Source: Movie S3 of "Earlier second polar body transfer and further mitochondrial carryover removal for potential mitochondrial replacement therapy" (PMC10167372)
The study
The authors transfer the second polar body (PB2) of one fertilised oocyte into another fertilised oocyte whose own female pre-pronucleus has been taken out, aiming to pass on nuclear DNA with few of the original mitochondria. They work in mouse and human.

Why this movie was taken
It demonstrates the "ePB2T-SRR" procedure (early PB2 transfer, then "secondary residue removal", the suction of a little cytoplasm) in donated human oocytes fertilised by sperm injection. It is an edited film with a title card and printed step captions; the last is "Step7. Perform secondary residue removal". Images are greyscale, with no fluorescent marker mentioned for this movie. Per the methods, the zona pellucida is opened by laser, PB2 is treated with inactivated Sendai virus to allow fusion, and flat needles of 15 µm (PB2 collection) and 12 µm (residue removal) are used, with cytochalasin B before PB2 collection. The oocytes' mitochondrial genotypes are not stated for this movie. No clock is visible; the scale bar length and frame interval are not stated.

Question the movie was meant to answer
How is each step carried out on human oocytes, and how do the oocyte and polar body look during it?

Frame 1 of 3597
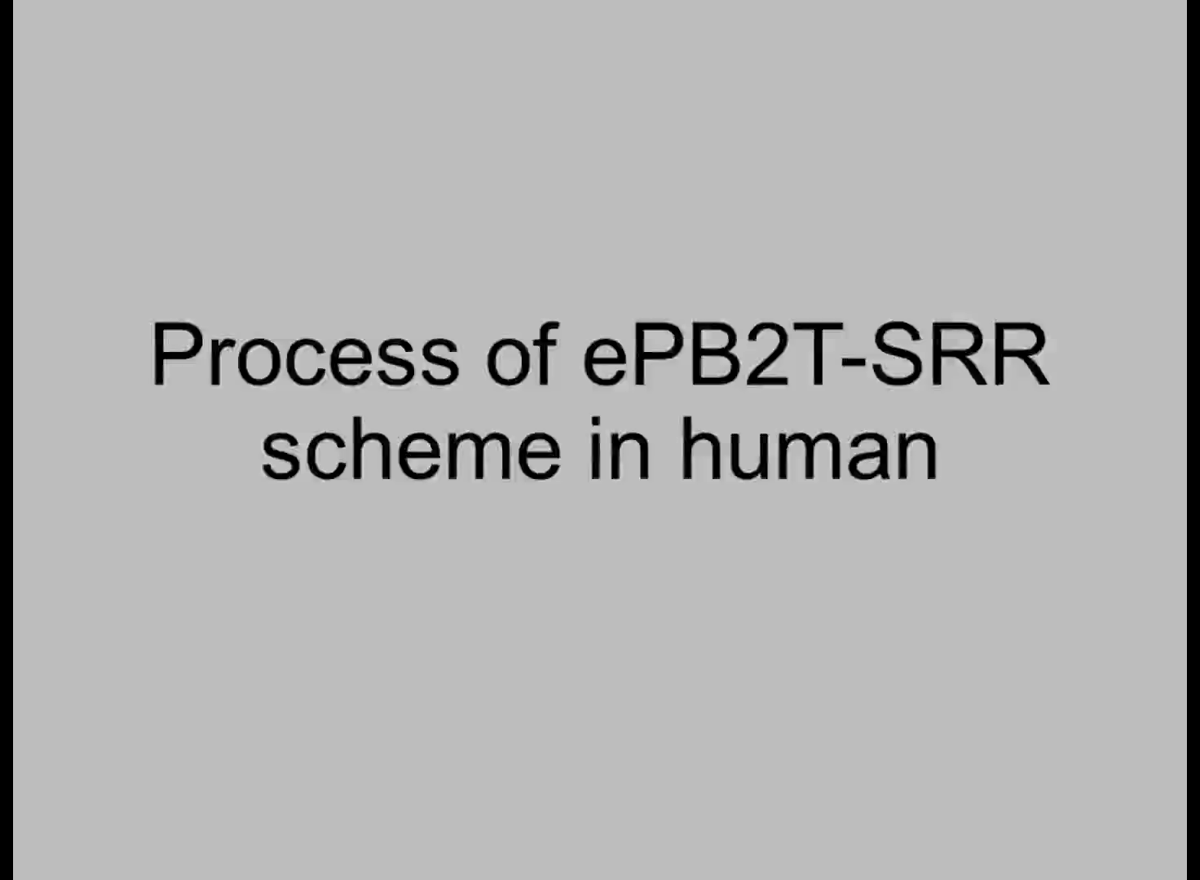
The system is the human oocyte just after fertilisation by sperm injection. A mature oocyte waits at metaphase II inside its glycoprotein coat, the zona pellucida, until sperm PLCζ sets off calcium oscillations. The sister chromatids then separate: one haploid set stays in the ooplasm to form the female pronucleus, and the other is pinched off with a little cytoplasm as the second polar body (PB2), which normally degenerates. Because PB2 carries a complete haploid maternal genome but few mitochondria, it could in principle replace the female chromatin of another fertilised oocyte, leaving that cell's sperm genome and abundant mitochondria in place.

The procedure tests whether these cells tolerate that exchange. Cytochalasin B, by blocking actin polymerisation, should make the cortex pliable enough for suction, and the Sendai virus envelope proteins should fuse the PB2 membrane with the oolemma. Working early means handling female chromatin before a full pronucleus forms. Residue removal presumably aims to withdraw mitochondria brought in with PB2 before they disperse.

No cell is visible yet: the frame is only a title card naming the human ePB2T-SRR scheme, so it says nothing about the oocytes' condition, meiotic stage or mitochondria.

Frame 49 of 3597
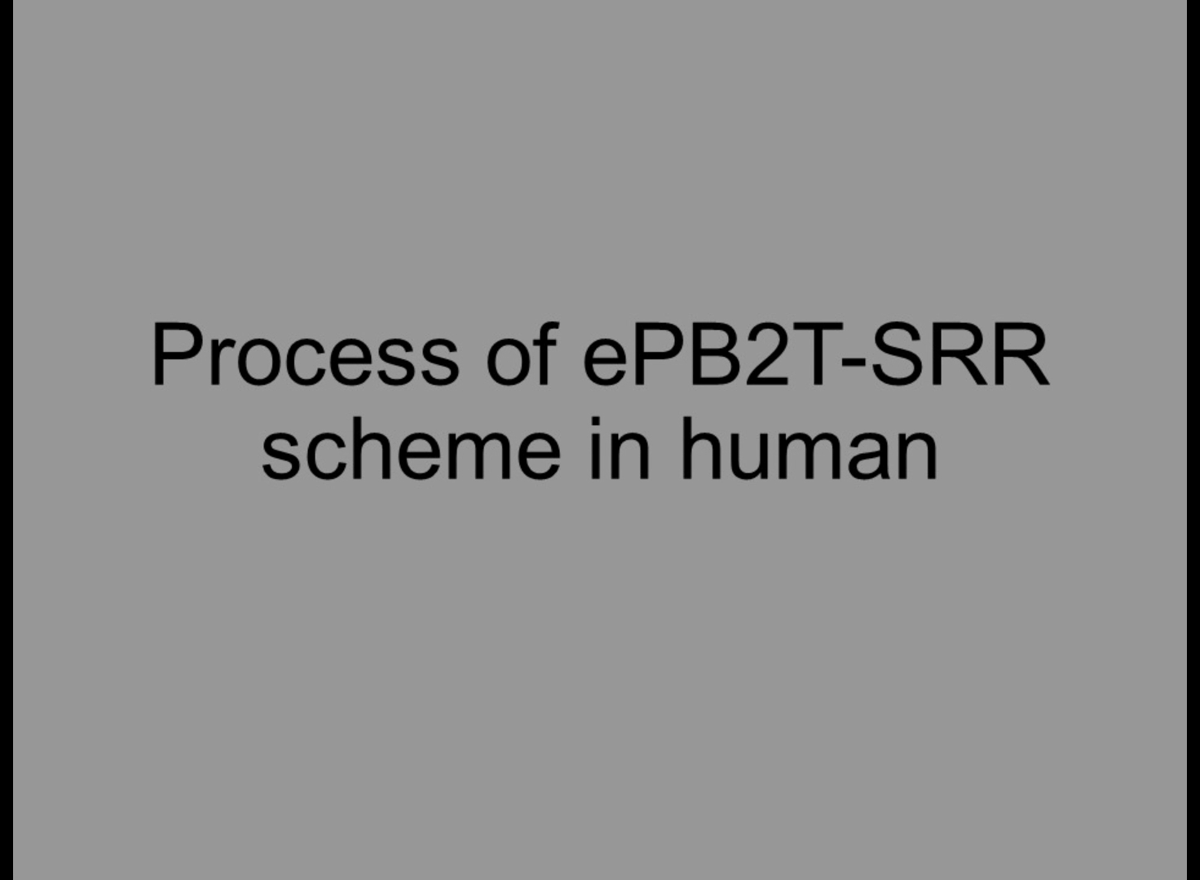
The oocytes and polar bodies have still not appeared: the same title card is on screen, and its dimming is an editing fade, not a change in any cell. This interval therefore adds no evidence about the oocytes' meiotic stage, the state of the second polar body or the mitochondria, and nothing in the earlier note needs correcting.

Because the film is edited, these frames also cannot be counted as time in the life of the cells. That matters here, since the female chromatin of a fertilised oocyte passes from anaphase II to a pronucleus over a few hours. How early the transfer is made will have to be judged from the cells themselves, by whether PB2 is out and intact and whether any pronucleus is visible.

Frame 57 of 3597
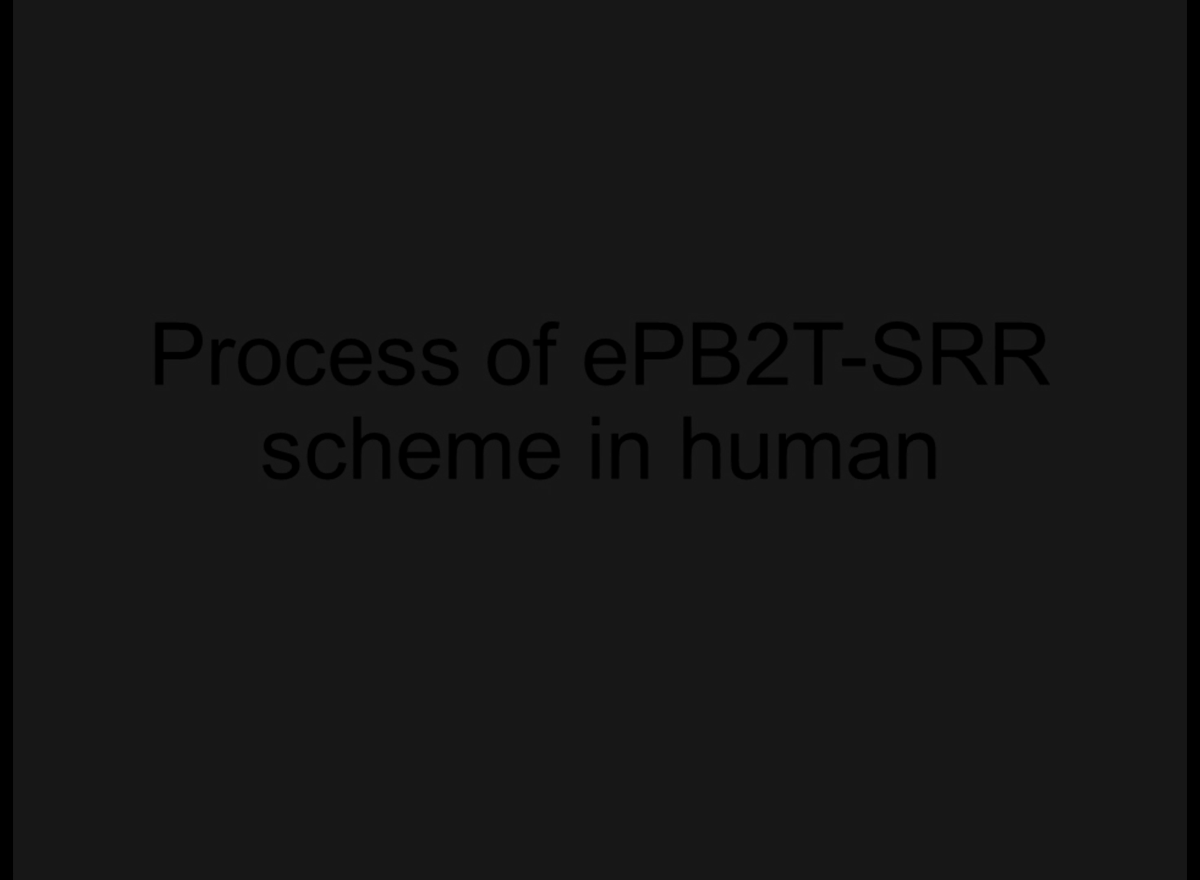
The oocytes and their second polar bodies are still out of view: the title card has faded almost to black, an editing transition that carries no information about any cell. Nothing can be added yet about meiotic stage, polar body integrity or mitochondria, and the earlier notes stand.

When the first oocyte appears, the most useful thing to check will be how PB2 sits against it. In other work on human oocytes, a freshly extruded PB2 can stay joined to the ooplasm for some time by a midbody bridge containing spindle microtubules. If that bridge persists here, pulling on PB2 could drag a strand of oolemma or cytoplasm with it, whereas a fully separated PB2 should come away cleanly. The first polar body may also lie in the same perivitelline space, so the two must be told apart before one is collected.

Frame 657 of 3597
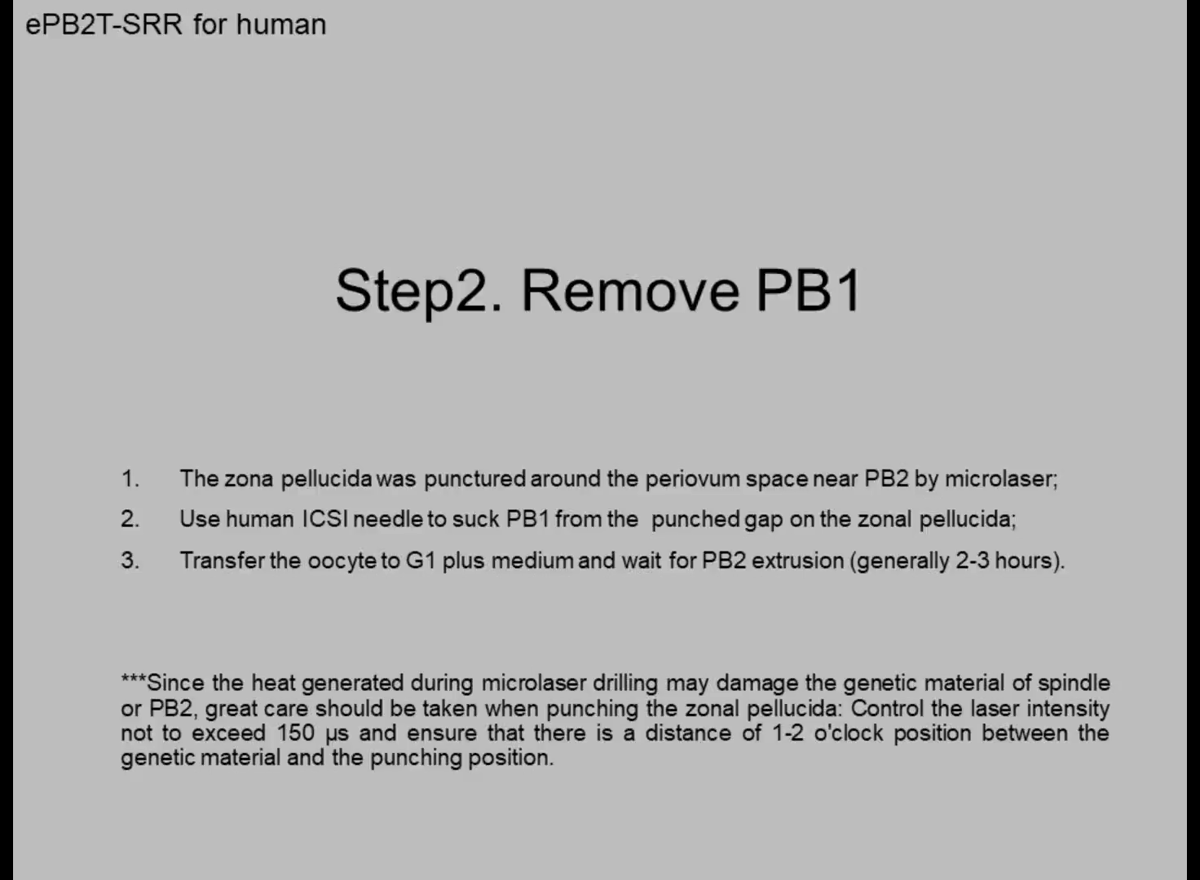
The oocyte receives the sperm. The injection needle, entering opposite the holding pipette, first pushes the elastic oolemma ahead of it into a deep, sharp funnel; the membrane then gives way, the funnel relaxes and the needle runs through the granular ooplasm to the far side. There a small, dark, elongated body leaves the tip and stays behind as a compact spot near the pipette side, most probably the sperm head. The needle leaves a faint track and a pale dimple at its entry, but no ooplasm escapes, so the oolemma probably reseals. When holding suction is released, the side drawn to a point rounds up, as expected from zona elasticity and cortical tension. No calcium signal or spindle can be seen, so activation is not shown. Fragmented material under the zona, a quarter turn from the entry, is the first polar body (PB1) according to the caption.

The new card corrects my starting point: the film begins with injection, and PB1 is removed before PB2 appears (2–3 hours later), largely avoiding the confusion I raised. "Near PB2" on the card probably means PB1. Its laser warning fits known biology, since heat can disassemble spindle microtubules and missegregate chromatids.

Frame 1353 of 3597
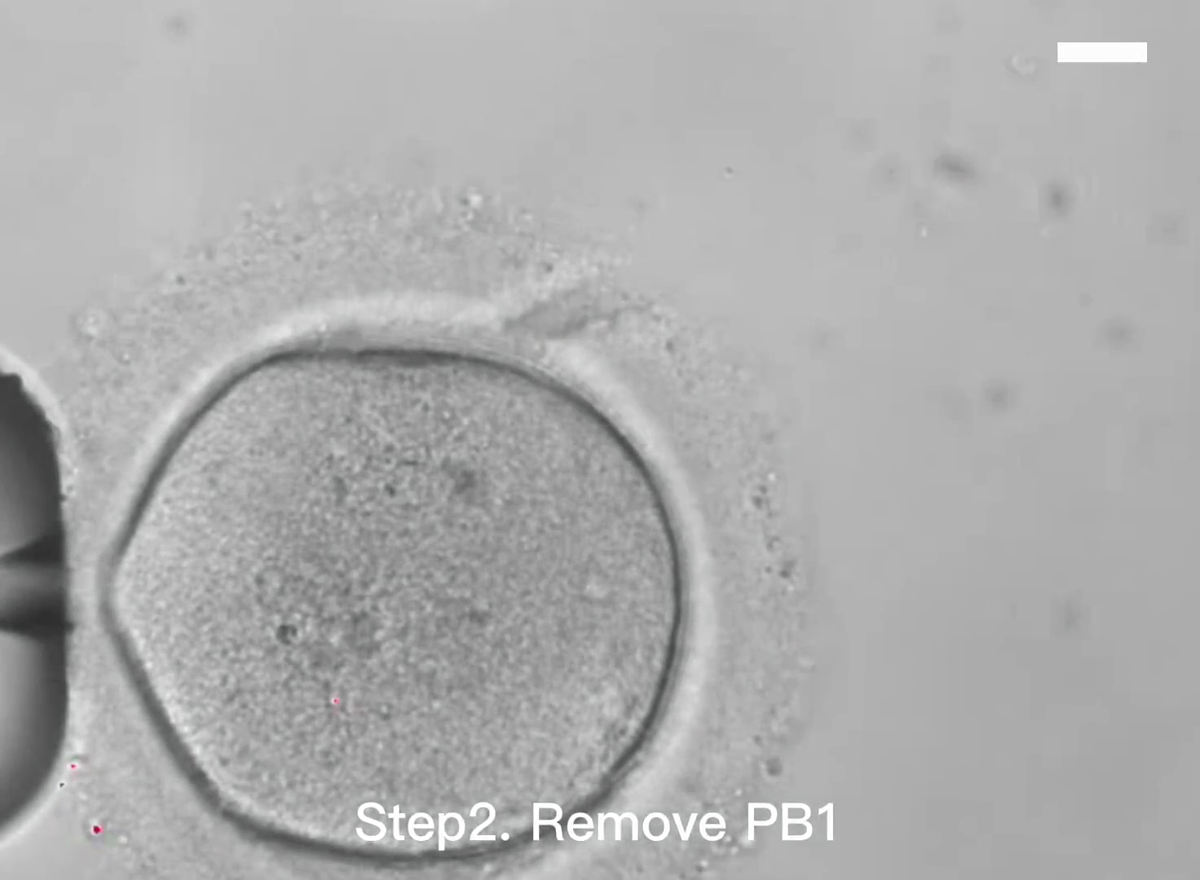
The oocyte gives up its first polar body (PB1) through a hole opened for it in the zona pellucida. The zona, a glycoprotein matrix that cannot heal, is first cut by the laser in steps: a small gap beside the perivitelline space grows outward into an oblique channel reaching the outer surface. It lies to one side of PB1, as the caption asks, to keep heat away from the chromatin expected near it. PB1 and the oolemma hold their shape throughout, which does not prove that the spindle escaped damage.

PB1 is here a smooth, flattened cap, unlike the fragmented one seen at injection, so this is probably another oocyte. The needle passes along the channel, grips PB1, crumples it and draws it along the oolemma and out through the zona. It trails no strand of ooplasm and the oolemma stays continuous, so any bridge left from meiosis I was probably severed long before.

The channel stays open after the needle leaves and could probably be reused to reach PB2. The oolemma stays flattened beneath PB1's former site, and the granular ooplasm is unchanged, with no PB2 or pronucleus visible. Meiosis II completion is therefore not shown.

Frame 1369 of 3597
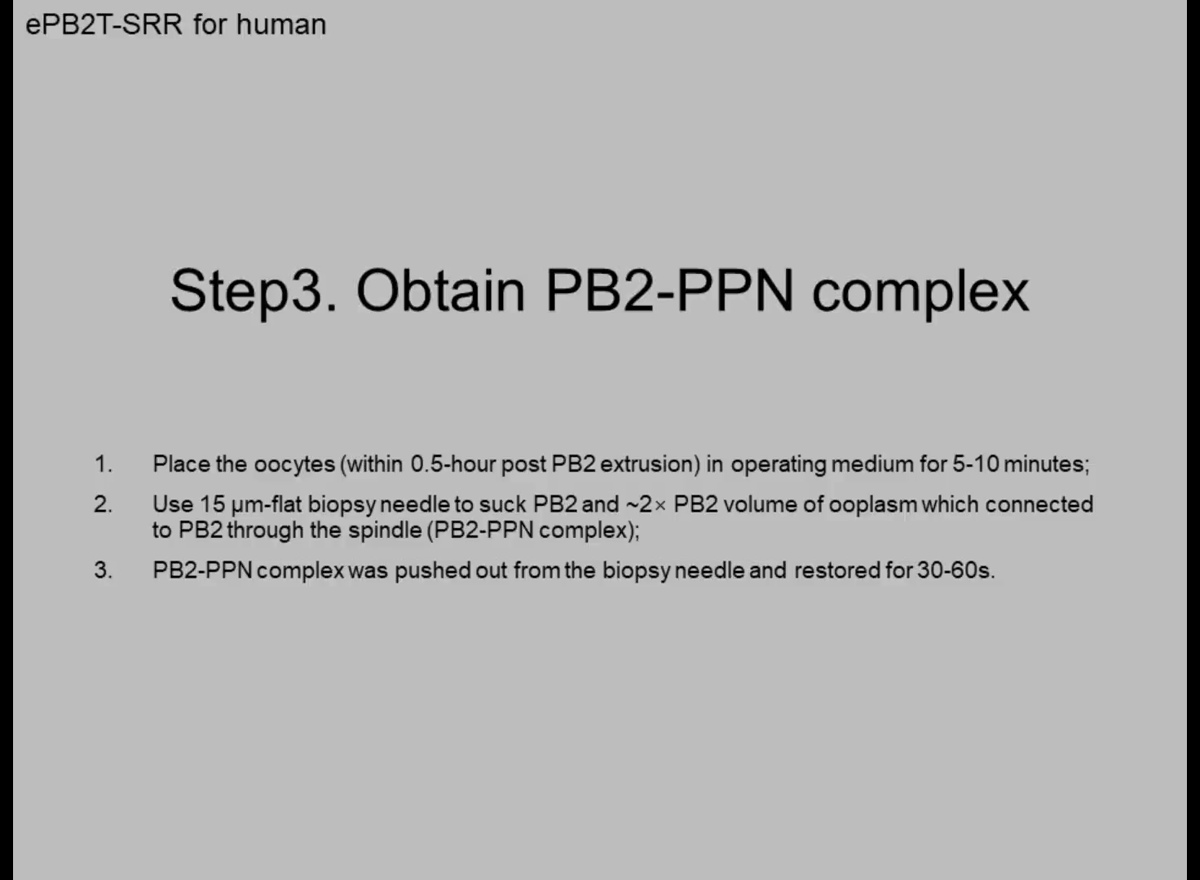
The oocyte does not visibly change before the film cuts away: its outline and granular ooplasm stay the same as the picture fades. PB2 extrusion therefore falls in the gap and is not shown.

The new card supports and refines my bridge idea. Within half an hour of extrusion, PB2 is described as still joined through the spindle to the female pre-pronucleus (PPN), the sister chromatids kept in the egg. The strand I treated as a hazard is thus used deliberately: pulling PB2 with about twice its volume of ooplasm should bring the unseen PPN along, removing female chromatin without a DNA stain.

The operating medium probably contains the cytochalasin B, which softens the actin cortex but spares the microtubules of the bridge. The 30–60 s rest presumably lets the stretched membrane and cytoplasm recoil. The extra ooplasm will carry mitochondria, so PB2 must later be separated cleanly from it.

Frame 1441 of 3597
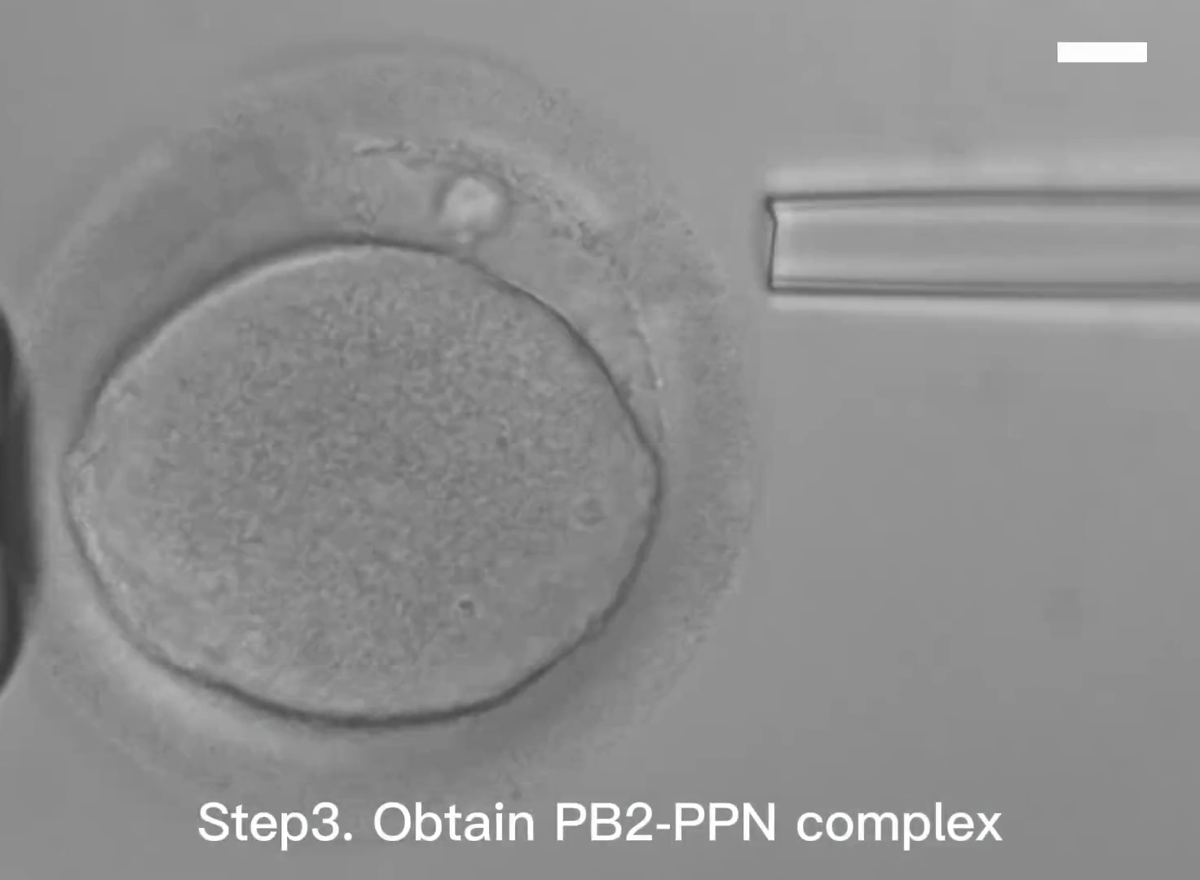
The oocyte now carries a small, smooth, rounded body in its perivitelline space, probably the second polar body (PB2), though a remnant of PB1 cannot be excluded. If it is PB2, the oocyte has completed meiosis II since the last cell view, with the extrusion itself cut from the film. Its compact outline contrasts with the crumpled PB1, as expected of a recently formed cell with intact membrane tension. A short, faint neck seems to join it to the oolemma, which would fit a persisting midbody bridge, but simple contact would look similar.

The ooplasm has no visible pronucleus, consistent with the early stage the procedure requires. Its granules are densest centrally, with a paler rim, perhaps organelles drawn inward after activation. The sister chromatids and spindle give no contrast here, so the PPN's location is inferred from PB2.

The flat needle has only approached: PB2 and the oolemma are not yet deformed, making this the baseline before aspiration.

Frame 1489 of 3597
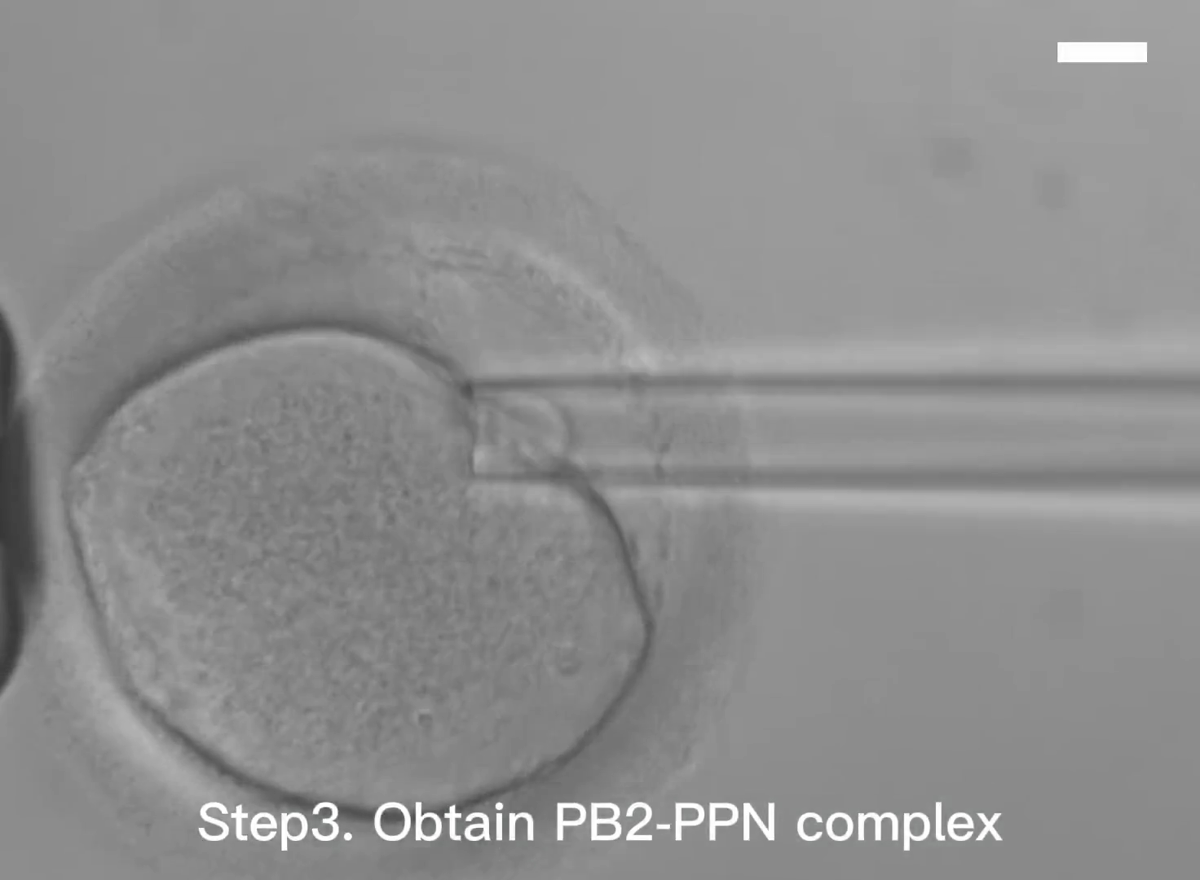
The oocyte now yields its probable PB2 to the needle while its own surface bends inward. The needle crosses the zona without visibly denting it, probably through the opening left by PB1 removal. PB2 is drawn into the lumen as a smooth, rounded front, so its membrane looks intact, and its pliability would fit an actin cortex softened by cytochalasin B.

The needle mouth then presses the oolemma beneath PB2 into a deep fold, and part of the oocyte's surface appears to continue into the lumen beside it. This brings the cortex where the PPN should lie up to the mouth, so both chromatid sets could be withdrawn together. The fold comes mainly from the needle's push, so it does not prove that a spindle bridge pulls the membrane along.

No granular ooplasm is clearly inside the lumen yet, and none leaks out; overlap of needle and cell blurs that boundary. PPN capture is therefore not shown.

